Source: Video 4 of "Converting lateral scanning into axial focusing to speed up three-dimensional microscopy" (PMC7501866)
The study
The authors build a remote-focusing system in which a laser spot scanned sideways over a fixed mirror (stepped or tilted) is turned into a change of focus depth. They test it in light-sheet and two-photon microscopes on cells, fixed brain tissue and living zebrafish.

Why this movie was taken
It is a test of volumetric imaging in a living animal. The sample is the heart of a 2.5-day-old zebrafish embryo carrying the vasculature marker Tg(kdrl:EGFP), embedded in methylcellulose; no experimental treatment is described. Two-photon imaging used a 12 kHz resonant focus scan over a mirror tilted by 5°. Each volume is 21 XZ planes stacked along Y, taken directly at 7.4 volumes per second (about 0.135 s apart). The single panel is an XY view. Colour shows depth, not different markers: red is 0 µm, through yellow, green and blue to violet at 55 µm. The clock runs from 0.0 to about 20 s. Scale bar 30 µm. The text does not say which heart chamber is in view.

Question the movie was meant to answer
How do the shape, position and depth of the labelled heart tissue change over time, and can they be followed at this volume rate?

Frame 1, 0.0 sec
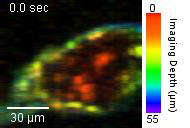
The endocardium is the part of this heart that we can see: a single layer of endothelial cells that expresses kdrl, and so EGFP, and lines the chamber lumen. Around it lies the contractile myocardium, which carries no label, so the muscle's work must be read from how it moves this lining. By 2.5 days a zebrafish heart has an atrium and a ventricle beating in sequence, typically about 120-150 times a minute in embryos (PMC5679653). Each contraction squeezes the endocardium inward and expels blood, and refilling pushes it back out. At 7.4 volumes per second, a beat at that rate would give only three or four volumes, enough to test whether the wall's shape and depth can be followed.

Here the endocardium encloses an open, oval lumen at least 90 µm long, running out of view at one end. Its cells lie shallowest over the middle and progressively deeper toward the rim, as expected for a domed chamber whose near wall faces the objective. The brightest patches are probably thick cell bodies, with the thin sheet between them dimmer. The open lumen suggests a chamber at least partly filled, but one volume cannot fix the cardiac phase, nor show whether this is atrium or ventricle.

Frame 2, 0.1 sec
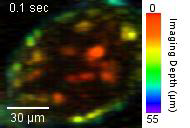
The chamber is filling: its unlabelled myocardium has probably relaxed, letting incoming blood push the endocardium outward. Opposite walls have moved apart within one volume interval, from roughly 60 to 80 µm wall to wall across the short axis, rounding the oval. One long wall supplies most of this, moving about 19 µm against only a few for the other. Simple drift of the heart would carry both walls the same way, so this is real expansion, although some sideways movement or rotation is probably added to it.

The shallow endocardium now extends farther toward the rim, as expected if the near wall is bulging into a broader dome. Bright cell bodies lie more widely scattered, consistent with stretching of the thin sheet between them, but sampling this sparse makes it hard to match most cells with confidence. Planes are collected in sequence along the chamber, so the end that runs out of view is caught roughly 0.05-0.1 s later than the opposite end. That probably explains much of why it already looked wide in the first volume while the opposite end still looked narrow.

The first volume therefore caught a smaller, less filled phase than its open lumen suggested. The chamber's identity remains unresolved.

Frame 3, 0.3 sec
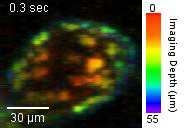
The chamber is now emptying: its unlabelled myocardium has probably begun to shorten, drawing the endocardium inward. Opposite walls have approached each other by roughly 7 µm each, which drift alone cannot explain, and the far end, previously cut off by the field, has pulled in enough to show its closed rim. The opposite end barely moves, so it may be better anchored. The lumen is still open, so ejection is only partial in this volume.

The near wall is also reshaped in depth. The brightest cell body shifts about 8 µm sideways and sinks from under 10 µm to roughly 15 µm. Its neighbours toward the retracting end also deepen, while those toward the steadier end stay shallow. This suggests that the dome flattens and tilts as it contracts, perhaps with some twist of the whole heart.

I was too cautious about matching cells: several bright bodies keep their relative order here and can plausibly be followed.

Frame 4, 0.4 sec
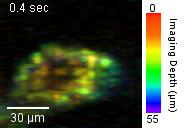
The chamber is deep in contraction, with the unlabelled myocardium probably near its fullest shortening as it drives blood out. The endocardium has narrowed from about 65 to 45 µm across and shortened by roughly 15 µm, cutting its projected area by around 40%. This inward movement is larger than in the previous interval, so emptying sped up.

One long wall swept in about 14-20 µm while the opposite wall moved only about 4-7 µm, which suggests that the heart also shifted sideways as it squeezed. The near wall sank too: most of its cells, previously at roughly 5-16 µm, now lie near 16-27 µm, although overlap with deeper wall in the projection blurs individual depths. The dome is therefore collapsing in all three dimensions.

Endothelial cell bodies now crowd into a dense arc near the tapering, deeper end, as expected when a stretched sheet recoils over a smaller surface. That crowding limits my earlier claim about following cells: matches across this large step are uncertain.

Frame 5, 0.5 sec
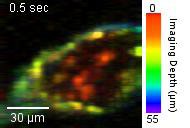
The chamber has switched from ejection to rapid refilling: its unlabelled myocardium has probably relaxed, and incoming blood is pushing the endocardium back out. In one interval the lumen reopens and the endocardium lengthens by about 20 µm, so its far end leaves the field again. Toward that free end the long walls part by roughly 8-16 and 11 µm in opposite directions, which shows true expansion. The opposite end has not yet widened, and its walls even lie a few micrometres closer together than at 0.4 s. That end is imaged earlier in each volume, so it was probably caught still near full contraction; its stillness says little about anchoring.

The near wall also rises by more than 10 µm, with several cell bodies now shallower than about 10 µm and well separated, so the dome is re-inflating and its sheet restretching. A bright cell near the free end probably moved about 23 µm outward at similar depth, though that match is tentative.

The size and shape closely repeat the first volume, so one beat takes about four volumes, or 0.54 s, close to 1.9 beats per second. Peak contraction probably fell between volumes.

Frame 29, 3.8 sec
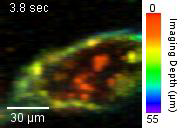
The chamber has kept a steady rhythm for about six more beats. Its muscle is again relaxing and the endocardium is partly re-expanded, in nearly the same shape and depth as at 0.5 s. The same early-refilling state returns about every four volumes, which confirms a beat of roughly 0.54 s, or about 1.9 per second.

The lumen is a little slimmer this time. One long wall lies about 2-4 µm farther in, the opposite wall up to about 3 µm farther in, and the cell near the free end somewhat closer to the centre. Most likely this volume caught refilling slightly earlier, because the beat is not an exact multiple of the volume interval or varies a little. A weaker fill is possible but not shown.

The shallow cells on the near wall keep their arrangement and depth, and the opposite end has returned to the same place. The endothelial sheet therefore deforms and recovers each beat without visible rearrangement, so cells can be matched at equal phase more safely than across a contraction.

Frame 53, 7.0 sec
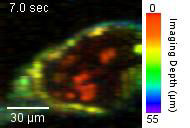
The heart has kept pumping at the same rhythm for about six more beats, and its chamber is again caught refilling, this time somewhat fuller. One long wall of the endocardium lies about 6 µm farther out than at 3.8 s and the opposite wall about 1-3 µm. The cell near the free end is farther along, at the edge of view. The near-wall cells have spread apart while staying shallower than about 10 µm, as expected for a stretched sheet over a rounder dome.

This volume was probably taken slightly later in refilling. A fixed mismatch between beat and sampling would shift the phase one way, yet the lumen was slimmer at 3.8 s and is now wider. The beat interval therefore probably varies by a few milliseconds around 0.54 s, although small differences in filling could contribute.

The opposite end, caught earlier in each volume, is again narrow and in nearly the same place, and most endothelial landmarks keep their order. The lining shows no sign of lasting dilation, drift or rearrangement.

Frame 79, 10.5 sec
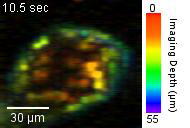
The chamber is caught about half a beat out of phase with the previous note. It is partway through ejection, with its unlabelled muscle probably shortening and pulling the lining inward. The free end, out of view at 7.0 s, now closes as a rounded rim inside the field, leaving an outline about 85 µm long. Near-wall cells that lay above about 10 µm are replaced by a compact row of bright bodies at roughly 13-20 µm, so the dome has flattened as well as shortened. At the steady rhythm of about 0.54 s, 3.5 s is close to six and a half beats, so this is a change of phase and not a change in the heart. The same bodies recur in nearly the same places and depths one beat apart.

The opposite end takes part in the beat too: its outer margin holds, but its wall lies roughly 10 µm farther out than at 7.0 s. In refilling volumes that end is caught early, while still contracted; here it is caught before it has squeezed down. It is therefore not a passive, fixed end.

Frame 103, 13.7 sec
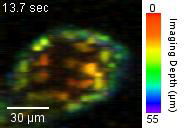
The heart has completed about six more beats and is again partway through ejection, in almost the same state as at 10.5 s. The row of bright endothelial cell bodies on the near wall lies within about 2 µm of its earlier place and at similar depth. The free end sits roughly 3 µm farther in, so this volume probably caught ejection a few milliseconds later.

In the beat leading here, contraction drew the endocardium into a narrow, crowded form about 40 µm across with the lumen nearly closed. Most near-wall cells sank to about 17-27 µm. This supports the idea that earlier volumes, including 0.4 s, missed peak contraction. Most re-expansion then took a single volume interval, bringing near-wall cells above 10 µm. The chamber filled a little more in the next volume before shrinking, so relaxation and inflow are probably fast and emptying is spread over longer, although sampling is coarse.

The lining still recovers its arrangement each beat.

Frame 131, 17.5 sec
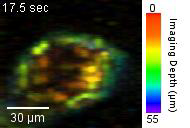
The heart has completed about seven more beats, and its chamber is again part-way through ejection, this time probably slightly nearer full contraction. The two long walls of the endocardium lie roughly 1-6 µm farther in than at 13.7 s. The bright cell bodies on the near wall are still at about 18 µm, at most a micrometre or so deeper, so the small further shortening shows mainly in the outline. The pair of cells on the opposite margin moved only about 3 µm at similar depth.

The beat leading here repeats the earlier sequence: near-collapse of the lumen, re-expansion within one volume interval, a full volume, then emptying spread over more than one interval. That repetition strengthens the case for fast filling.

Across 10.5, 13.7 and 17.5 s the sampled phase moves later, as expected if the beat now averages a few milliseconds less than four volume intervals. In the first five seconds it held still or moved slightly earlier, so the beat has probably quickened very slightly, by less than 1%. The lining shows no lasting change.

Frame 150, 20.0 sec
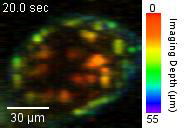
The chamber has just begun to empty after reaching its fullest, about four and three-quarter beats after the previous note. The endocardium is roughly 70 µm across, against about 53 µm at 17.5 s, and most near-wall cells have risen from nearer 18 µm to about 9-15 µm and spread apart.

In the beat leading here, the free end narrowed and crowded its cells while the opposite end was still open. One volume later the free end had refilled beyond the field while the opposite end was pinched to about 30 µm. This looks like a contraction travelling from the free end, but the free end is imaged roughly 0.05-0.1 s after the opposite end in every volume. It would therefore appear ahead in both squeezing and refilling even if the whole chamber moved together, so a travelling wave is not shown. The opposite end does move: one rim cell there appears to sweep about 20 µm.

One beat apart, cells return to within 2 µm, with phase slightly later. Bright cells near full expansion lie within a few micrometres of their places at 0.1 s, so the lining shows no lasting change over 20 s.

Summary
The visible tissue is the kdrl:EGFP endocardium, the lining of one unidentified heart chamber. The unlabelled myocardium around it presumably supplies the force, and the lining reports each squeeze and refill. The chamber filled between 0.0 and 0.1 s, began emptying at 0.3 s, was strongly narrowed at 0.4 s and was refilling at 0.5 s. As it contracted, its long walls approached each other, its free end retracted and its near wall sank from about 1-10 µm when full to roughly 16-27 µm. Relaxation reversed all three changes. This cycle repeats about 37 times in 20 s, every 0.54 s or roughly 1.9 beats per second, with no pause. At this sampling alone a beat near 5.5 per second would look similar, but the authors' 156-volume-per-second movie (Supplementary Video 5) shows what appears to be the same heart, cell for cell, with the same 0.54 s beat in the same order. Differences between 3.8, 13.7 and 20.0 s are mainly beat phase. The endothelial sheet deformed and recovered without visible lasting change.

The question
The movie answers it partly. Shape, position and depth of the lining can be followed clearly at the scale of the whole chamber: 0.0-0.5 s shows one beat, and the kymograph shows that its rhythm persists. Bright endothelial cells can be matched between beats at similar phase, as at 10.5 and 13.7 s, and often through small steps. Matches become uncertain across the fastest steps, such as 0.3 to 0.4 s and 0.4 to 0.5 s. About four volumes per beat are too few to time peak contraction or measure wall velocity. Each volume is also swept along the chamber, so the free end is caught roughly 0.05-0.1 s after the opposite end, a tenth to a fifth of a beat, and its shape is not an instant. Part of the chamber leaves the field when full (0.0, 3.8 s).

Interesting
First, near 20 s the free end seemed to narrow and refill before the opposite end, like a contraction wave. Most of this lead is probably made by the sweep of the planes. In the faster movie the two ends change within about 0.03-0.05 s of each other, the free end slightly first, so only a small real lead may remain. Its planes were aligned afterwards, so it cannot settle so short a delay. Reversing the scan order, or fast imaging of a myocardial calcium reporter, would test it.

Second, re-expansion often took one volume interval, while emptying took longer. The faster movie supports this moderately: most of the outline's growth takes about 0.14 s and most of its shrinkage about 0.19 s. Fast relaxation or a pulse of inflow could explain it. Tracking blood cells and both chambers together would separate these causes and identify the chamber.

Third, the sampled phase did not shift evenly. It held still or moved slightly earlier for about 5 s, then moved later in uneven steps, by about 0.1 s in all. A constant beat just under four volume intervals does not fit this. The simplest reading is a beat that varies and slightly quickens by less than 1%, although uneven volume timing is possible. An independent high-speed heartbeat trace would decide.

